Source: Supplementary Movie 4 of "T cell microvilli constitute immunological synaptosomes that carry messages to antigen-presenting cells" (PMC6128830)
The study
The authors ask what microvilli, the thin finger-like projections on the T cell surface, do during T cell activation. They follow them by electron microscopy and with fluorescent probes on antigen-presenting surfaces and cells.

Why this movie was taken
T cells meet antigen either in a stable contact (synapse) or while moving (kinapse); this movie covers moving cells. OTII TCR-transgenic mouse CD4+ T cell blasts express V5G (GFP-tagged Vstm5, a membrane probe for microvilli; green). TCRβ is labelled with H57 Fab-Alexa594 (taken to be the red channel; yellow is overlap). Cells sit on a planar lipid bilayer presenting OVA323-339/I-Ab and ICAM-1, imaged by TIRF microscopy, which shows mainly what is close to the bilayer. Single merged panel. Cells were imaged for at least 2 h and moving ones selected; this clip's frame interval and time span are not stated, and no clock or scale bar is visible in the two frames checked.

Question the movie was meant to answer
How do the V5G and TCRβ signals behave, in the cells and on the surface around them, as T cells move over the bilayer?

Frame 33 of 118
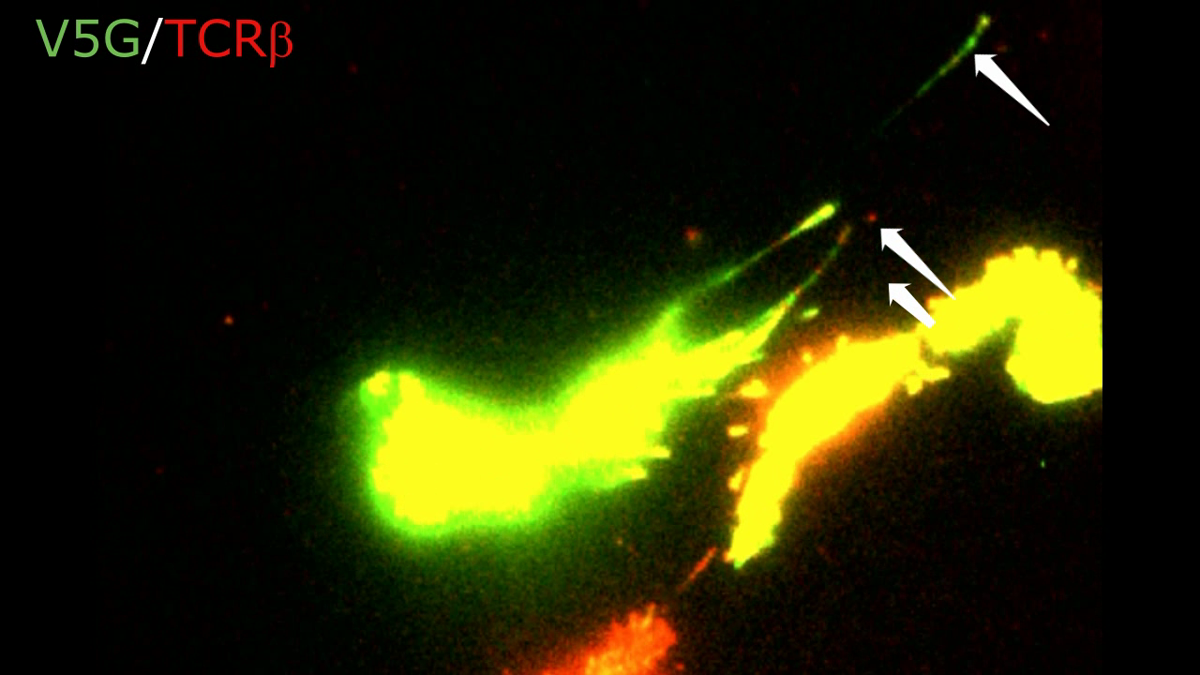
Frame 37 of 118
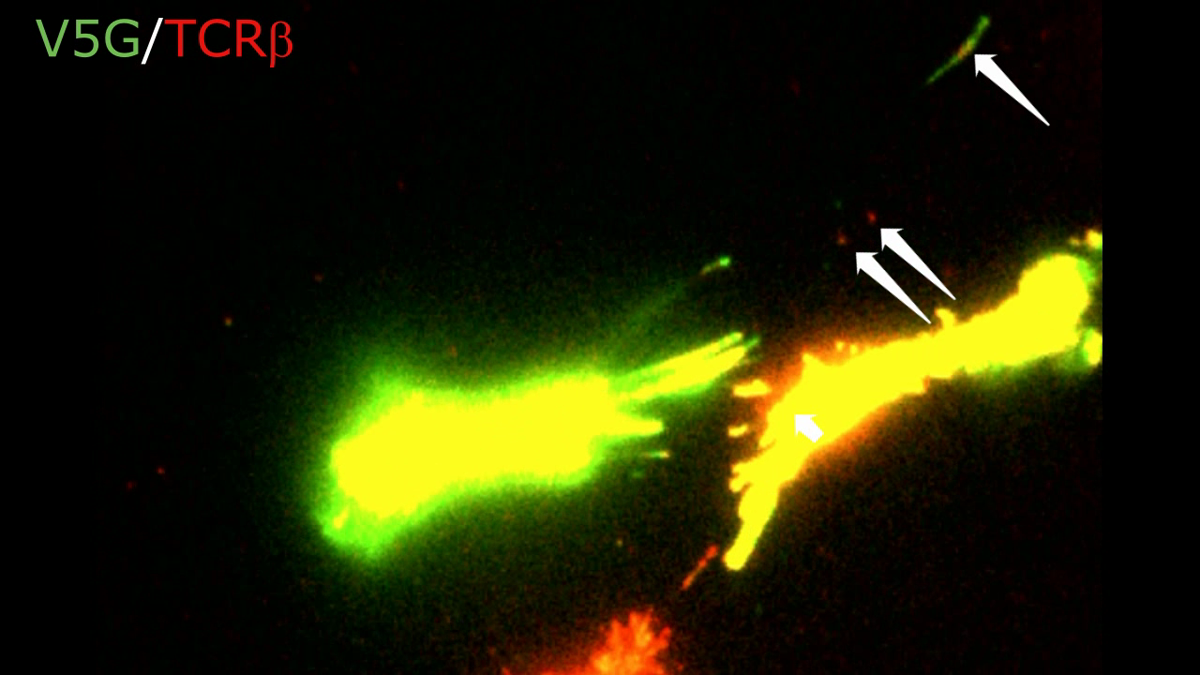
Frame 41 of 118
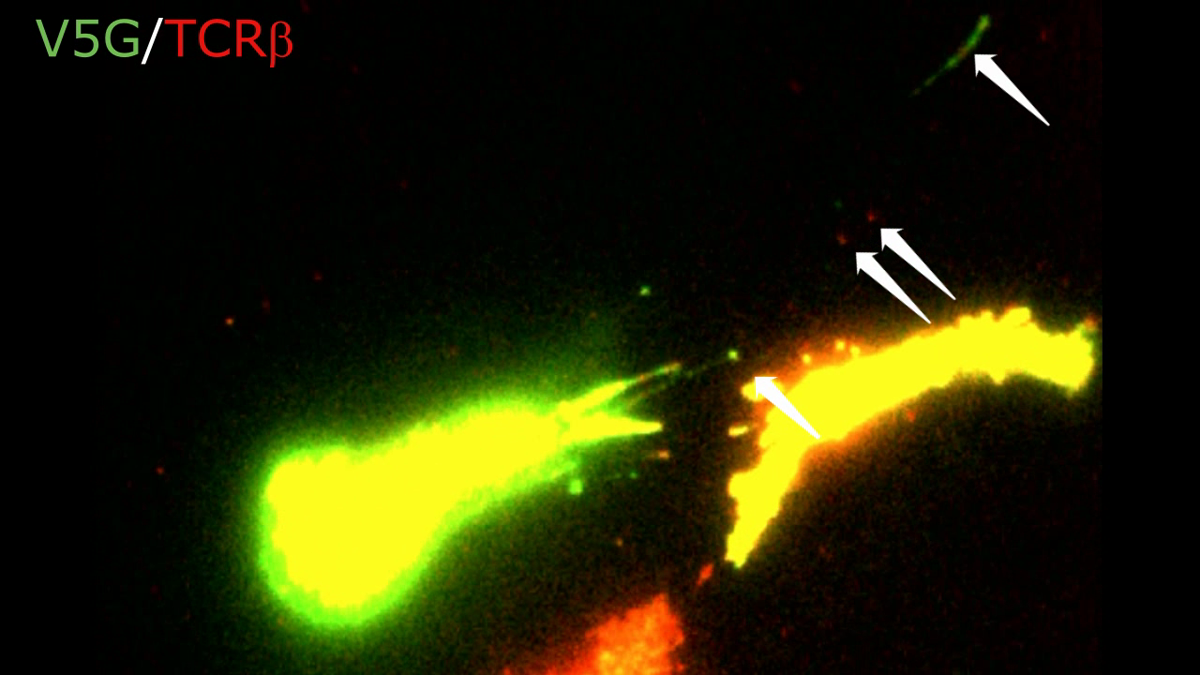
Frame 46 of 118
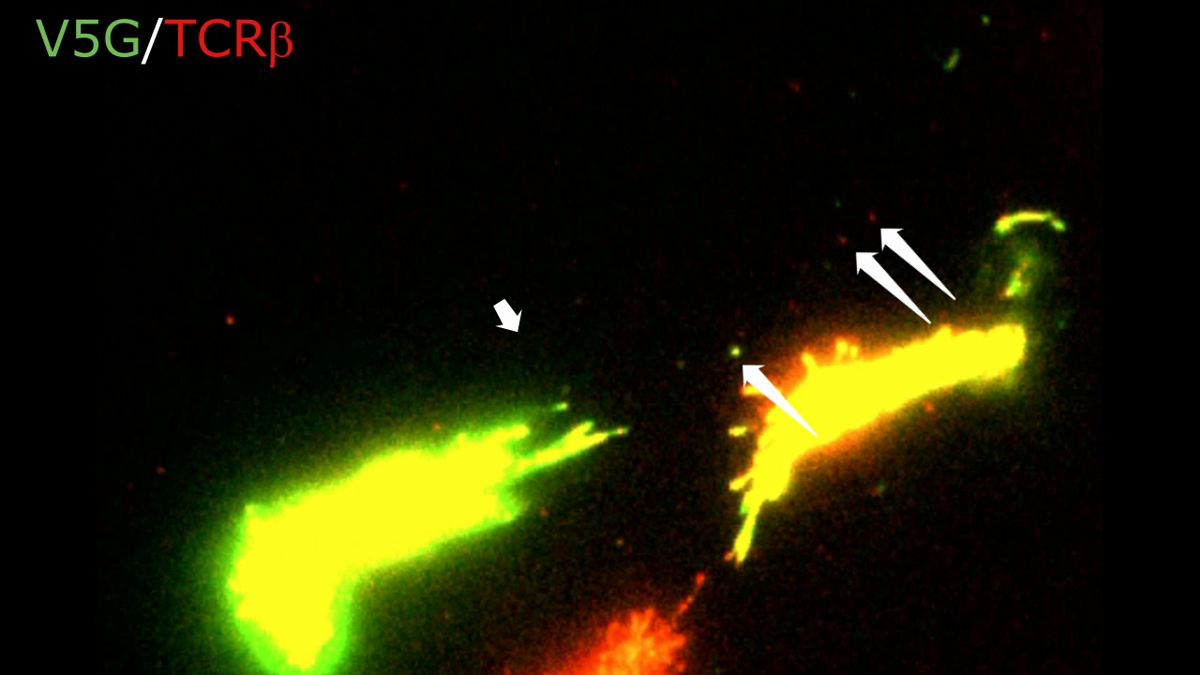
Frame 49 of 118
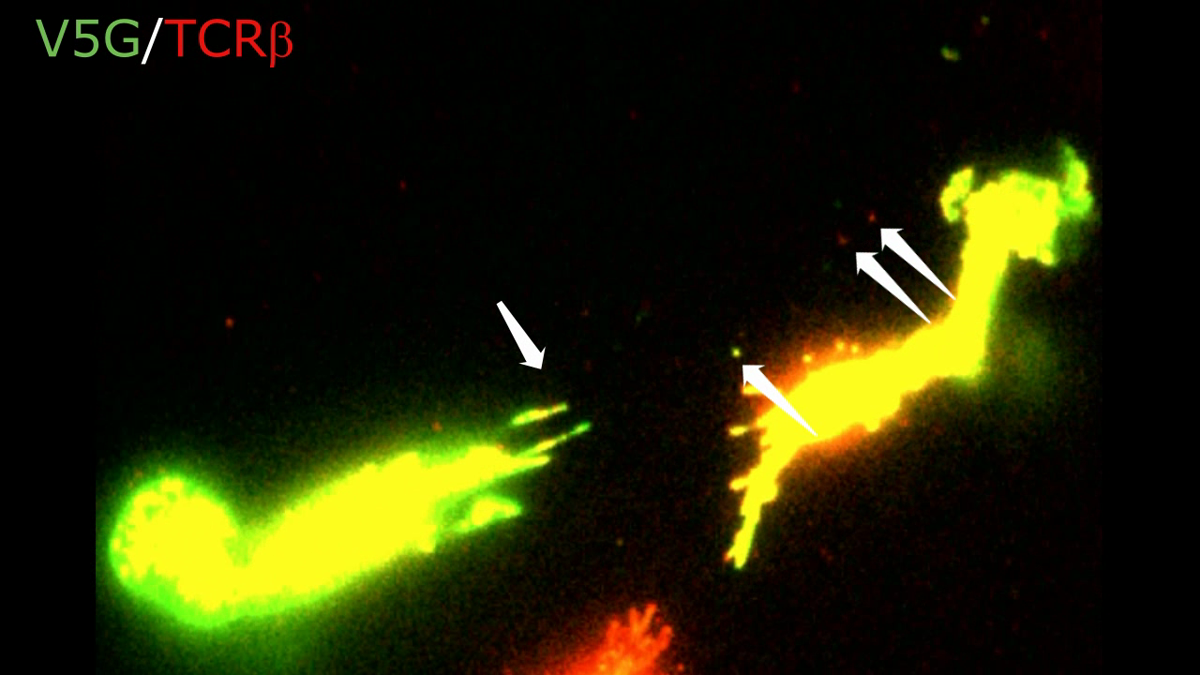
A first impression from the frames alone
Fibre-tip composition before detachment may predict deposit composition. Frames: around 30-34 the upper fibre has a swollen, V5G-dominated tip, while the lower fibre beside it ends TCRβ-rich. After both recoil, a faint V5G-only dot sits near the upper tip's old anchor and a TCRβ-dominated dot near the lower one, and both hold their place. Inference: markers may be sorted between tips before scission, so one rear may make at least two kinds of remnant. Possible causes are pMHC engagement at some tips only, or LFA-1-held tips with few receptors. One cell and very few tips, so suggestive only.

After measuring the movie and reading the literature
Crawling T cell leaves two colours of debris
In one movie of one crawling T cell, tail fibres left several receptor-rich specks and two specks of membrane marker with almost no detectable receptor, but the colour of a fibre's tip just before release was not shown to foretell the colour of its speck.

First, the limits: one cell, one movie, nine hand-picked tip/deposit pairs, saturated display values for several tips, and no suitable second movie. The proposal that tip composition predicts deposit composition was not supported by the tests I could run, and the break itself was never resolved.

A T cell crawling over an antigen-bearing bilayer drags fibres from its rear. The first reader saw a green-tipped (V5G, a membrane marker) and a red-tipped (TCRβ) fibre leave a green and a red dot.

The dots are real. The green one appears in frame 34 where the upper fibre end had been parked and stays for over thirty frames at R/G 0.23; the lower fibre's dot has R/G 3.35. A second green dot lies along the lower fibre's line. Channels register to about a pixel, no green dot was there beforehand, and never-visited bilayer holds none as bright. Green-dominant remnants are rare: 1 of 9 pairs, against 7 red-dominant and 1 balanced.

The upper tip is misdescribed. It is at the display ceiling in both colours and nearly balanced once readable (R 205, G 235), with more displayed TCRβ than the "TCRβ-rich" lower tip. Tip and deposit ratios correlate weakly (rho 0.55, p=0.12), falling to 0.15 and 0.05 when the tip is read one or two frames earlier. Against my reading, the five unsaturated tips give rho 0.80 (p=0.10), so prediction is unproven, not disproved.

My preferred account is which stretch of fibre is left. The severed lower-fibre piece grades from red at its far end to green nearer the cell, and a red dot and a weak green signal remain along that line. The paper places TCRβ at tips and Vstm5 along the stalk, and Supp. Fig. 4c shows beaded red on continuous green. This is inference for these fibres only, and it does not by itself explain why the upper fibre left no red. A V5G-rich thread passing nearby is another possible source.

The authors told a reviewer that red dots lose V5G through GFP quenching. In three red dots green fades about as fast as red, and in one most green goes within two frames; another deposit does fade gradually.

The paper counts TCRβ+ particles and shows V5G-poor red dots; I found no report of TCRβ-poor V5G dots. Particles with and without TCR from helper T cells are already published (PMC6748831). What remains new is a small live example: two green dots, one cell.

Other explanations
1. Tip composition predicts the deposit (first reader), about 15%. For: rank order of the two fibres is kept; rho 0.55 over 9 pairs and 0.80 over the 5 unsaturated ones. Against: neither is significant; rho falls to 0.15 and 0.05 when the tip is read one or two frames earlier; the upper tip was strongly TCRβ-positive. Saturation prevents exclusion.

2. GFP quenching makes red dots (authors' reply), below 10% as main cause. Against: in 3 red dots G fades about as fast as R, not clearly faster (B: G -55%, R -54%; F: G -14%, R -10%; G: G -23%, R -19%), and F loses most green between frames 68 and 70. For: in F and G the green loss is slightly the larger, and in one deposit (D, frames 50-68) V5G wanes gradually before a red dot remains. It cannot make a green dot; green dot A itself loses 42% of G by frames 60-67.

3. Green dots are debris of the long V5G-rich thread left by the same cell, about 15%. For: the thread runs close by at frames 19-34. Against: a rough line fit passes 12 px away at frame 23 and 35 px at frame 34, but with 10-15 px residuals, so this test is weak; the dot coincides with a tip parked there for several frames.

4. Channel shift, noise, compression, below 5%.

5. pMHC-held against LFA-1-held tips: untested here. Fig. 7h reports far fewer TCR+ TMPs without ICAM-1, and Fig. 3f shows ICAM-1 alone yields some particles, TCR content not shown.

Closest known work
Nearest: PMC6748831 (opened). dSTORM of helper T cell ectosomes on bilayers finds TCR-only, other-protein-only (CD40L, ICOS or BST2) and double-positive particles. Same: one T cell type leaves TCR-positive and TCR-negative particles. Differs: after synapse cells were removed, with no Vstm5 and no live fibre history. What is left as new: watching two kinds appear live behind one crawling cell, and a TCRβ-laden tip leaving a TCRβ-poor dot (1 event).
PMC9203538 (opened): trans-synaptic vesicles are compositionally and spatially heterogeneous; bead/synapse format.
PMC10205730 (opened): same group; V5G+ rear protrusions fragment in kinapse and TCR is shed; no two-colour tip/deposit comparison in the passages read.
PMC6682677 (opened): review likening TMPs to neutrophil trails and migrasomes.
PMC9023195, PMC11473597: migrasomes on retraction fibres (abstract openings only).

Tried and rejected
Channel misregistration: rejected (0-1 px). Pre-existing green dot: none at the site in frames 1-5. GFP quenching as the main source of red dots: not supported, though one deposit (D) fades gradually. Tip ratio as predictor: not significant at any of three tip frames; unsaturated subset rho 0.80, n=5, p=0.10. Thread line fit: too noisy to decide. Repeat green dots at (329,504)/(348,526): transient, gone by about frame 90, not counted. Side finding: the first arrowed red dot by this site (872,218) is already there in frames 1-4, before the travelling cell arrives (R 77-105 against 6-11 background), so this cell did not leave it on this pass.

